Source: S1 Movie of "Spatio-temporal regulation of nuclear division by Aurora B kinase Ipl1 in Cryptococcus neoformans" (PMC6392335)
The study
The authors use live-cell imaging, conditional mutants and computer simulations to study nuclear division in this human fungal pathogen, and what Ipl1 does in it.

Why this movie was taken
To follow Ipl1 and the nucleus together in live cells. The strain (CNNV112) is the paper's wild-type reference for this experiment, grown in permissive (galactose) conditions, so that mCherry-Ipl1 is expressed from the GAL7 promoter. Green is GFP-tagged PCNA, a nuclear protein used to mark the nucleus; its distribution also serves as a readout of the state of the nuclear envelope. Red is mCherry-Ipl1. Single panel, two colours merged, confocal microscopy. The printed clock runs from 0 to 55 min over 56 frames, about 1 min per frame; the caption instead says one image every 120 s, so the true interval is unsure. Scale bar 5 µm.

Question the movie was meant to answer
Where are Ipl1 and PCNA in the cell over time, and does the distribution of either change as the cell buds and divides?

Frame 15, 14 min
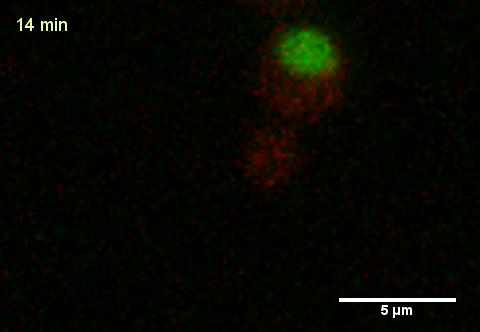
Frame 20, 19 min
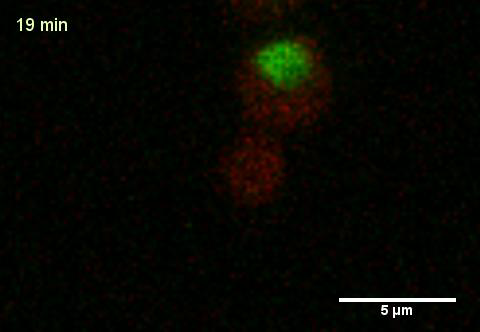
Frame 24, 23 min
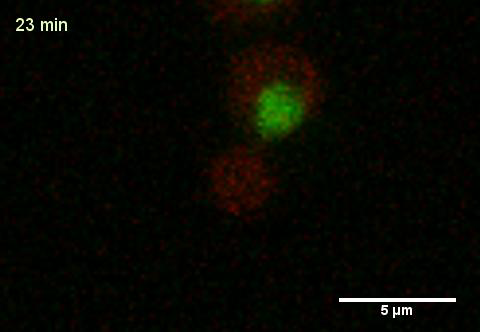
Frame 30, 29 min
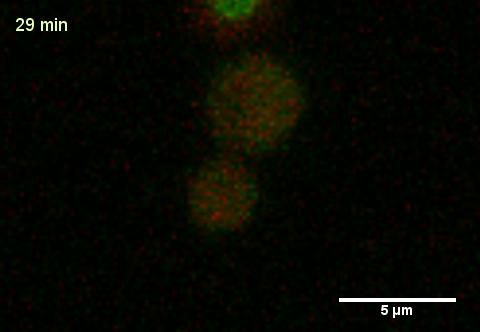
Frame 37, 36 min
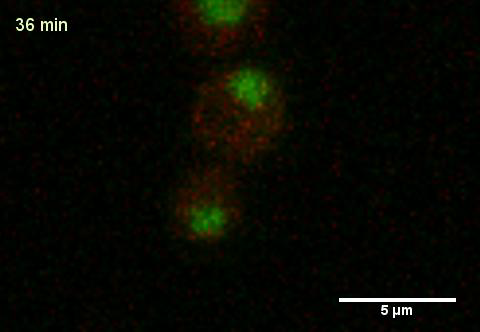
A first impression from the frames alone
PCNA fills the bud before it fills the mother's cytoplasm, so the nuclear barrier may fail first at the bud-facing end. At 23 min PCNA is sharply bounded in a nucleus on the mother's neck side, with a slightly drawn-out leading tip. At 25 min it is even in both compartments. The frame between them (24 min, described in the notes but not on these sheets) has the bud already at its mitotic PCNA level, while a smaller nuclear remnant persists in the mother, whose cytoplasm has gained much less. A uniformly permeable envelope in the larger mother should release PCNA mainly into the mother first. A local opening at the leading edge, where pulling force is probably focused, would explain the order. A part of the nucleus pushed through the neck before opening inside the bud would also explain it.

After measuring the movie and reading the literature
Dividing yeast nucleus may leak budward first
In the single transition frame of the one dividing Cryptococcus cell that could be followed, a nuclear protein had filled the bud to its final level while the mother cell had made only about a third of its rise and still held a shrinking piece of nucleus; where the nucleus opened was not seen.

The tests that would settle this could not be run: there is no envelope marker, no faster imaging, no z-planes and no second PCNA movie. What follows rests on 1 of 1 scorable divisions, in one frame.

Cryptococcus moves its nucleus into the bud before dividing it, and its nuclear barrier fails on the way. GFP-PCNA is nuclear until then and afterwards spreads through the cell. The first reader noticed that clock 24 min catches the spread half done, with the bud ahead.

The pixels confirm that. From frame 24 to 25 the bud rises from 5.7 to 24.6 grey levels, its final value, while the mother cytoplasm goes from 8.4 to 14.4 and reaches 26.7 a frame later. A second segmentation agrees. Glare from the remaining nucleus is not the cause: at equal distance from it the bud is about twice as bright as the mother. The remnant lost about half its signal, close to what the compartments gained. Background and totals are steady. The mother also gained PCNA, so the bud runs ahead; it does not fill alone.

The meaning is open. For release from a bud-side part of the nucleus: an Ipl1 spot is already in the bud, and histone-marked chromatin passes the neck as a tapered or dumbbell shape in 2 of 2 cells of another strain. Against it: no PCNA lobe was in the bud one frame earlier, no bright bridge shows on a line through the neck, and Ipl1 is no longer excluded from the rear remnant, which does not support a closed rear lobe. A small bud fed by part of an evenly leaky nucleus would also fill first, so a force-loaded tip rupture is not needed. Timing within the frame is a serious rival: related movies were projected z-stacks, and the remnant dims from top to bottom, as scan skew or forward draining would both give. Flat mother and falling bud profiles argue only against a simple top-down scan.

The paper reports leakage during migration, and Fig 1C steps over the transition. S2B Fig shows one Ipl1-depleted cell with more PCNA in the bud, by eye and unremarked, but with its nucleus away from the neck.

The nearest paper opened is a review classing Ustilago mitosis as envelope tearing. The Ustilago original and the earlier Cryptococcus paper could not be read and may already cover this. Left as new is one order of filling in one cell: real in the pixels, its cause unproven.

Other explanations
1. Evenly permeable nucleus partly in the bud; the small bud fills fast. About 35%, inside the best reading. For: H4 dumbbells, 2 of 2 cells; Ipl1 spot in bud. Against: needs restricted exchange at the neck, and no nuclear bridge is seen there.
2. Timing within the frame (slow scan or z-stack projection of a release lasting seconds). About 30%. For: Methods describe maximum projection and sequential colours for related movies (settings for this movie not given); the bud sits exactly at its final level; the remnant dims from top to bottom (98 to about 60), which scan skew or forward draining would both give. Against a simple top-down scan: mother green flat with y (+0.02 per px), bud falling (-0.08 per px). Z-order not excluded.
3. Closed PCNA-rich lobe out of focus in the bud. About 5%. Against: bud green nearly even and equal to the mixed level.
4. Glare or display scaling. Under 3%. Against: equal-distance test, steady background.
5. New or pre-existing bud PCNA. Under 2%. Against: bud 5-6 until f24; nuclear loss about matches the gains.
Remainder: other or unknown.

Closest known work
Nearest opened: PMC6115875, a review that groups Ustilago maydis and S. japonicus as fungi whose envelope tears in mitosis, and describes GFP-NLS spilling to the cytoplasm before Magnaporthe nuclei pass narrow pegs. Same: barrier loss linked to confined nuclear migration. Differs: other species; leak precedes passage; no mother-versus-bud order in the passages read.
PMC8129912 (opened): review; U. maydis mitosis starts with pore disassembly, as in animals.
PMC6034078, PMC11142667 (23), PMC11175454 (24), PMC11774493 (35): opened at keyword passages; C. neoformans envelope or semi-open mitosis, no leak direction found.
Nearest by title, not readable: PMC1142577, Straube 2005, U. maydis, 'nuclear migration strips off the envelope'; PMC3791896, Kozubowski 2013, C. neoformans. Either may already contain this.
Left as new: only the bud-ahead order of PCNA release, 1 cell.

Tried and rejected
Automatic split at f25 failed where nucleus and bud touch (error); replaced by circle fits, which misfit the mother in f23 and wander by several pixels. Masks in a check ran slightly into the upper neighbour.
Ipl1 exclusion as a test of the rear barrier: core 35.6±1.9 against mother 35.8±0.8 in f25, so no exclusion remains; this does not support a still-closed rear lobe. But it was already 31.6±1.1 against 32.9±0.9 in f24, before PCNA escaped, so the test is unreliable either way.
Neck bridge looked for on a straight line and not seen.
Rejected: glare, splice, bleaching, gain change. The drawn-out tip in f24 was not quantified; S2B was judged by eye.

